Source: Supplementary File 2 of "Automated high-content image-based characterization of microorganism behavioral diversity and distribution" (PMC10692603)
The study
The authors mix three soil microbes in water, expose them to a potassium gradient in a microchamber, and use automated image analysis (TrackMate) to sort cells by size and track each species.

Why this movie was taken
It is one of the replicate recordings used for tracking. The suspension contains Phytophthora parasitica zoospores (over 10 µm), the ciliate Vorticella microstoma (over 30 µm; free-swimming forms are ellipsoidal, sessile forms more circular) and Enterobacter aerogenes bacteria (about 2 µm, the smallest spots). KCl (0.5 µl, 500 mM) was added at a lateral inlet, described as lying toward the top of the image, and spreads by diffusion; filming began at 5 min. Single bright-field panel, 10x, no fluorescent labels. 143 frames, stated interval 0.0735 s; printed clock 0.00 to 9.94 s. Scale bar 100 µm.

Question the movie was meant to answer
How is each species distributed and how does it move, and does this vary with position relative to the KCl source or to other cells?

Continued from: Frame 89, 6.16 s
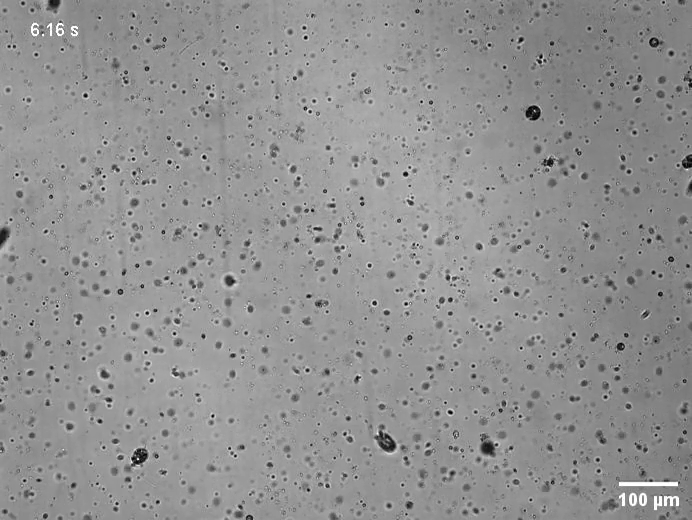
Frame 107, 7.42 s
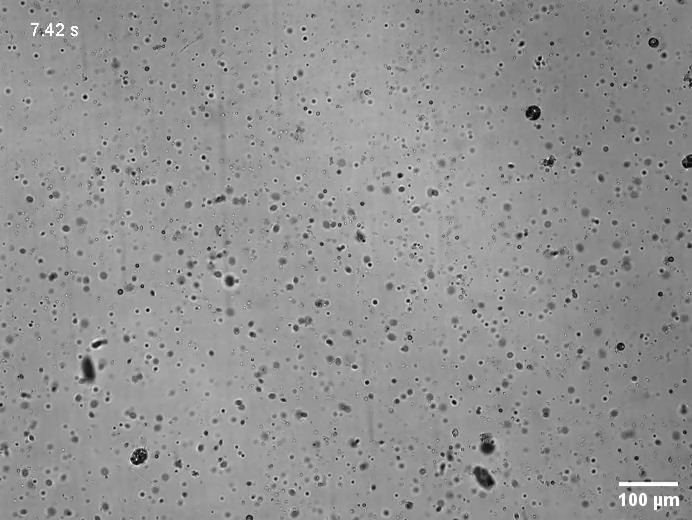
The granular ciliate now swims the clearest helix so far. Its long axis flips between parallel to the source edge and steeply inward about every 0.2 s, three times over, while it drifts obliquely away from the source. Its projected speed falls to about 90–150 µm/s at the turn inward and reaches about 210–255 µm/s in between. Such regularity fits asymmetric ciliary thrust with body rotation, with a cycle of about 0.42 s. Its earlier inward-then-sideways turns were probably phases of a slower, less regular helix, since before about 4.7 s they recurred at intervals of roughly 0.8–1.3 s and it averaged only 90–155 µm/s. Almost touching the fixed round body neither displaces that body nor breaks the rhythm.

A fast *Vorticella* travels about 600 µm away from the source at a fairly steady 465–545 µm/s, rocking its axis as it goes. Having crossed most of the field with no clear speed change, it shows no obvious dependence on position along the presumed K⁺ gradient, although one cell cannot exclude a subtle effect.

The looping zoospore-like body now turns almost on the spot and continues unchanged as this ciliate passes beside it. Other zoospore-sized cells keep rearranging among settled bodies without forming a tight aggregate.

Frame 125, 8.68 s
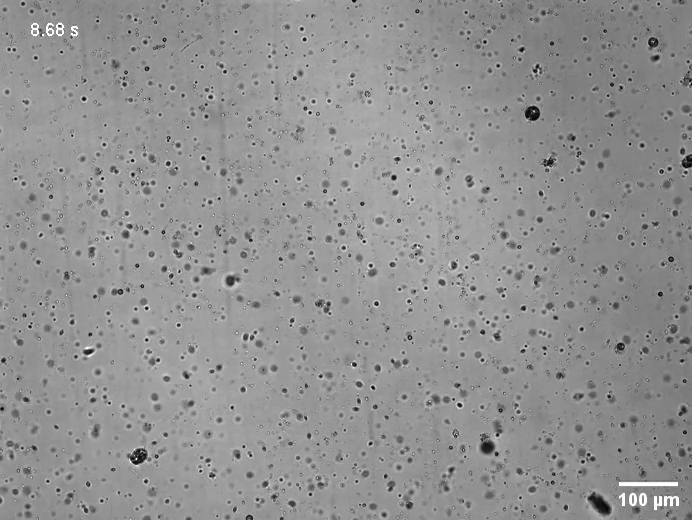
The granular ciliate keeps swimming its helix, doubling the record of that rhythm's persistence. Its axis still flips between parallel to the source edge and steeply inward about every 0.2 s, with projected speeds between about 155 and 265 µm/s. One half-second of this advances it only some 80 µm: over 1.26 s it gains about 200 µm, mostly sideways, so asymmetric ciliary thrust needs no repeated K⁺ reactions to explain the weaving.

The fast *Vorticella* exits away from the source at about 490–540 µm/s, still without stopping.

The bright-edged, zoospore-sized body that lay beside its path stays within a patch about 35 µm wide, turning through a full circle roughly every 0.6 s. Tight circling by a flagellated zoospore, perhaps near a surface, is plausible. It was looping before the ciliate passed and continues after it has gone, so the wake is not the cause. In other work, K⁺ slows zoospores and sets them on continuous circular paths (PMC9068220), but most neighbours here swim straight, and one cell cannot separate a K⁺ response from preparation to encyst. Other zoospore-sized cells rearrange without tight aggregation.

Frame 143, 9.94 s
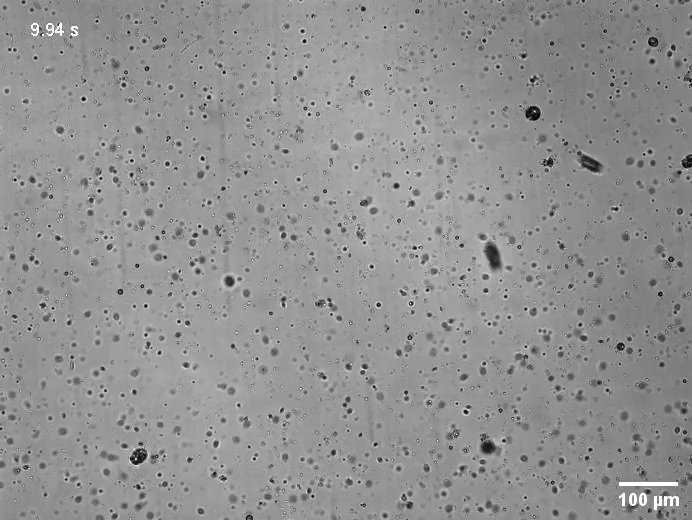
The free-swimming *Vorticella* keep weaving through asymmetric ciliary drive, now in two cells that enter one after the other from the source side. One flips its axis between oblique and steep with a full swing about every 0.4 s, at 455–535 µm/s, again fitting a helix. The other weaves somewhat more weakly at roughly 400–590 µm/s and passes over or under a round fixed body without displacing it. They diverge from about 65 to 230 µm apart, so they are not travelling as a pair.

Both head away from the source, but earlier swimmers went sourceward just as fast, so two cells do not establish K⁺ repulsion of the ciliates. The granular ciliate skims along the far edge and leaves.

What is probably the same circling zoospore-sized body goes on turning within roughly 50 µm. Other zoospore-sized cells rearrange without aggregating, and the zone within about 260 µm of the source side stays almost free of swimmers, its edge having shifted little in ten seconds. Fast ciliates are steered individually, whereas zoospores are distributed as K⁺ repulsion predicts; a no-KCl control would be needed to confirm the cause.

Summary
The clearest pattern is a split between species. Swimming zoospore-sized cells, usually moving at about 70–150 µm/s, fill the middle and far regions but are almost absent within about 260 µm of the source side throughout the recording. Non-swimming bodies remain there, and free-swimming *Vorticella* cross it freely. Zoospore-sized cells form no tight aggregate.

Free-swimming *Vorticella* cruise on ciliary power, mostly at about 300–550 µm/s, and turn without clear backward swimming. They weave about every 0.4–0.6 s, shortening and slowing, then lengthening and recovering, which suggests pitching along helical paths (1.12–1.68 s). A close pair overlaps near 3.29 s and separates by 3.64 s without stopping. One fast swimmer turns round and pauses from 4.06 s to about 4.9 s, just as another overlaps it, and swims fast again by about 5.3 s.

A slower granular ciliate stalls at 2.45 s and pivots by 2.87 s. From about 6 to 9 s it weaves every 0.42 s, so its earlier, slower turns were probably phases of a helix too. It leaves by 9.94 s.

Fixed round bodies stay in place, which argues against bulk flow. The finest, bacteria-sized specks show no resolvable collective movement.

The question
Partly answered. Zoospores depend on position: on average about 1 swimmer per frame is tracked in the sixth of the field nearest the source, 12 in the next, and 40–55 in each of the others. Near the edge of the empty zone, about two in five sourceward swimmers turn back, against about one in ten in the far part. Both companion recordings show a similar gap. This fits known negative chemotaxis of *P. parasitica* toward K⁺ below about 1–4 mM (PMC7718214), but loss of motility near the source could add to it. *Vorticella* show no such dependence: four of five ciliates lie nearest the source at 0.00 s, but five of six in the middle or far regions at 3.64 s, and typical speed is about 460 µm/s in every third of the field. Most close passes cause no obvious reaction (1.89, 3.29 s), with the 4.06 s stop a possible exception. Bacterial motion is unresolved. K⁺ was not measured, and no KCl-free control is shown.

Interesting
1. The granular ciliate averages 90–205 µm/s, whereas smoother *Vorticella* often reach 450–550 µm/s. It could be a well-fed cell, another life stage or another species. The speed difference is clear, the cause a guess. Staining food vacuoles and cilia while tracking known stages, with sequencing of isolated cells, would test this.

2. Small bodies within about 45 µm of the fixed round body on the source side move mostly along lines toward it, at about 25 µm/s, which is not seen in an empty area. It may be an attached *Vorticella* drawing a weak feeding current, or something passive such as a bubble. Confidence is low. Tracer beads and a view of its cilia would decide.

3. A zoospore-sized body runs straight at about 220 µm/s, then loops from about 4.0 s to the end, late on about every 0.6 s. It could be circling at a surface, responding to K⁺ or preparing to encyst. Its identity and the cause are uncertain. Flagellar imaging at known depth, with and without KCl, followed until encystment, would separate these.

